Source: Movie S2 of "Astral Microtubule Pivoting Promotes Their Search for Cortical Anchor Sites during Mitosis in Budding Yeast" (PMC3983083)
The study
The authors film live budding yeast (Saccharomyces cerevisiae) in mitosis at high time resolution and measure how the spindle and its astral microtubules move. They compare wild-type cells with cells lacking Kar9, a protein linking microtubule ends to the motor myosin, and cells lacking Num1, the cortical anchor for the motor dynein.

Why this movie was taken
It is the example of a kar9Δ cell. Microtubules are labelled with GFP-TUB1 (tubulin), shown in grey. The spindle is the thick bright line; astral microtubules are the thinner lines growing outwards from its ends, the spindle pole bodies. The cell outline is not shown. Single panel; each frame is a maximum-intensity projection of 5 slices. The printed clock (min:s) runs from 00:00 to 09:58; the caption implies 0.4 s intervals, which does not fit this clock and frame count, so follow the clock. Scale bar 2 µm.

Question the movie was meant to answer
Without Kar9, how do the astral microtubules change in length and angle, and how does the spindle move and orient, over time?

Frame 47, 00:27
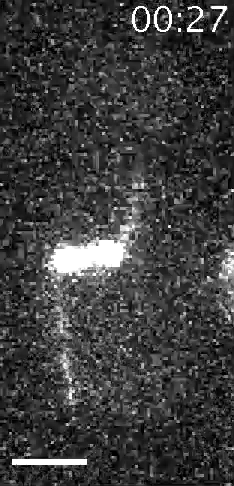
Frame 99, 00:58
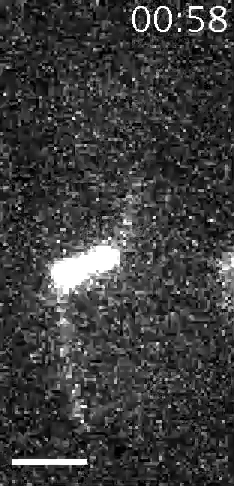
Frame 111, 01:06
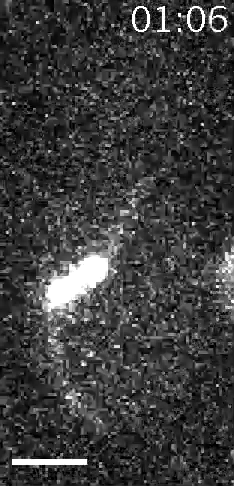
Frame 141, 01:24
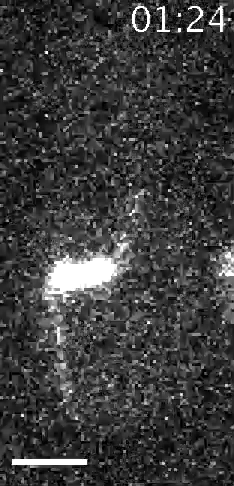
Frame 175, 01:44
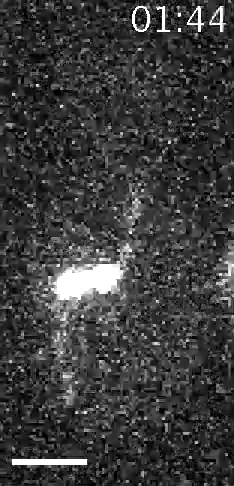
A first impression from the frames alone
A microtubule veers along the mother's far cortex as its pole swings in, then it straightens and the turn is undone. Frames: between 00:58 and 01:06 this pole moves about 0.6 µm toward the far cortex and tilt rises from about 18° to 35°. The microtubule becomes curved and its outer part veers sideways near the far cortex. The turn is still present at 01:08. By 01:24 the microtubule is straight and shorter, its tip has drawn back, and tilt is near 12°. Knowledge: lateral sliding along the cortex is typical of Num1-anchored dynein, whose spindle movements are usually linked to later mitosis. Inference: this may be one load-and-release cycle of a cortical motor in the mother of a pre-anaphase cell, with elastic recoil of the nucleus or microtubule. A pole pushed from behind could also bend the microtubule, but the bud-directed tip slips back at the same time.

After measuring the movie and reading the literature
Brief tug on a yeast spindle, then release
In one yeast cell lacking Kar9, one end of the spindle moved about 0.8 µm deeper into the mother cell in ten seconds, its microtubule's far end shifted along the cell edge and then bowed, and most of the movement was undone within about 17 seconds; a short motor pull would explain this but was not tested.

Untested first: whether dynein, or any cortical motor, caused this event cannot be decided here. There is no motor label, no z information, and the num1Δ movie has no comparable microtubule at the far mother cortex. The one available timing test did not favour the claim: the tip does not detectably lead the pole, and the best lag has it 1.2 s behind.

What is seen is one event in one cell. Between about 0:57 and 1:07 the mother-side pole moves 0.8 µm toward the far end of the mother, and tilt rises from 15-19° to 37-38°. The neighbour does not move. The bud-side pole follows by 0.57 µm and its microtubule is drawn out of the neck. By 1:24 the mother pole is within 0.2 µm of its start.

The microtubule tip lies at the lower-left outline recovered from background fluorescence. It shifts along the outline from about 0.6 to 0.9 µm, stands still until 1:06, slips to about 1.25 µm, and returns. The inner microtubule is not bent during the stroke. A bow of about 0.16 µm appears only at 1:06-1:08, outside the usual range, and is gone by about 1:16. The first reader therefore had the veer and reversal right but the timing of bend and straightening wrong.

Several measurements weaken the motor reading. The apparent extra straightness during the stroke, which could have meant tension, is not resolved. Tip and pole changes are correlated even outside the event (r = 0.62, overlapping windows), so tip shift may be pivoting geometry. This is the only inward move above 0.3 µm of 3 in the first 105 s, and 0 of 4 other movies has a comparable event.

Against a push from behind, the bud microtubule lost its place in the neck. I put a cortical pull at 50% and dynein at 40%, passive motion with skidding at 30%, a push at 15%.

The source paper does not describe or plot this event; all five figures were opened. It does say that dynein in mother and daughter pulls, and that rapid bud-directed moves may retract. The nearest opened paper, PMC6080947, reports kar9Δ pre-anaphase spindle movements that coincide with sliding along the cortex. Dynein activity at this stage is therefore expected. What remains is one mother-directed example with a late bow and slip: a new case of a known kind.

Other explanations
1. Passive or other nuclear/spindle motion that carries the pole in, so the long microtubule pivots, is pressed against the cortex and skids (about 30%). For: tip-pole coupling outside the event, no tip lead, late bow. Against: it is the largest 10 s move of this pole in 10 min (0.75 µm on the filtered track; 95th percentile 0.36 µm).
2. Push by the bud-side microtubule (about 15%). For: late bow of the mother microtubule. Against: the bud microtubule leaves the neck band rather than staying braced, and the mother microtubule is not bent for most of the stroke.
3. End-on capture and shrinkage (a form of cortical pull, inside the 50%). For: contour falls about 0.3 µm while the tip is fixed at 1:01-1:06. Against as sole mechanism: the tip also shifts.
4. Out-of-plane rotation or tracking error (about 5%). Against: both poles translate, spindle length is steady to about 2 px, the neighbour is stationary.

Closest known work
Nearest, opened: PMC6080947 (passages). In kar9Δ HU-arrested pre-anaphase cells, spindle movements through the neck coincide with lateral sliding of an astral microtubule along the cortex (citing Moore 2009); sliding and capture-shrinkage are distinguished; Num1 and dynein foci occur in mother and bud. Same: genotype, stage, candidate mechanism. Left as new: one aborted move toward the mother's far cortex with a late bow and slip, in a single cell.
PMC5732302 (opened): kar9Δ HU cells as dynein movement assay; She1 proposed to inhibit dynein in the mother, which counts somewhat against a strong mother pull.
PMC5584168 (passages): dynein-dependent back-and-forth spindle movements in kar9Δ (citing Yeh 2000, Moore 2009).
PMC3983083: source, opened. Adames and Cooper 2000, Yeh 2000 and Moore 2009 were not opened.

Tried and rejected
Drift: neighbour stationary. Repeated frames: none, minimum difference 29 against median 31. Fixed-threshold spindle ends included a microtubule stub; replaced. Automatic tip tracing ran past the cell edge; replaced by kymographs. Bud-side automatic tips not used. Onset fits: 55-57 s for pole, tilt and cortical tip, but 50 and 65 s for single row bands, so unstable. My earlier argument that the microtubule was straighter, hence under tension, is withdrawn: not resolved by a tip-independent measure. My earlier statement that it was nearly straight at 1:09.5 is narrowed: 0.09 µm of bow remained at 1:09-1:12. The other two inward moves in this movie (0.26 and 0.25 µm) had small distal shifts (up to 0.11-0.13 µm, inconsistent between rows); bow change was -0.01 and -0.07 against -0.12 µm here. The 2:00-2:16 swing goes toward the bud and is not a repeat.

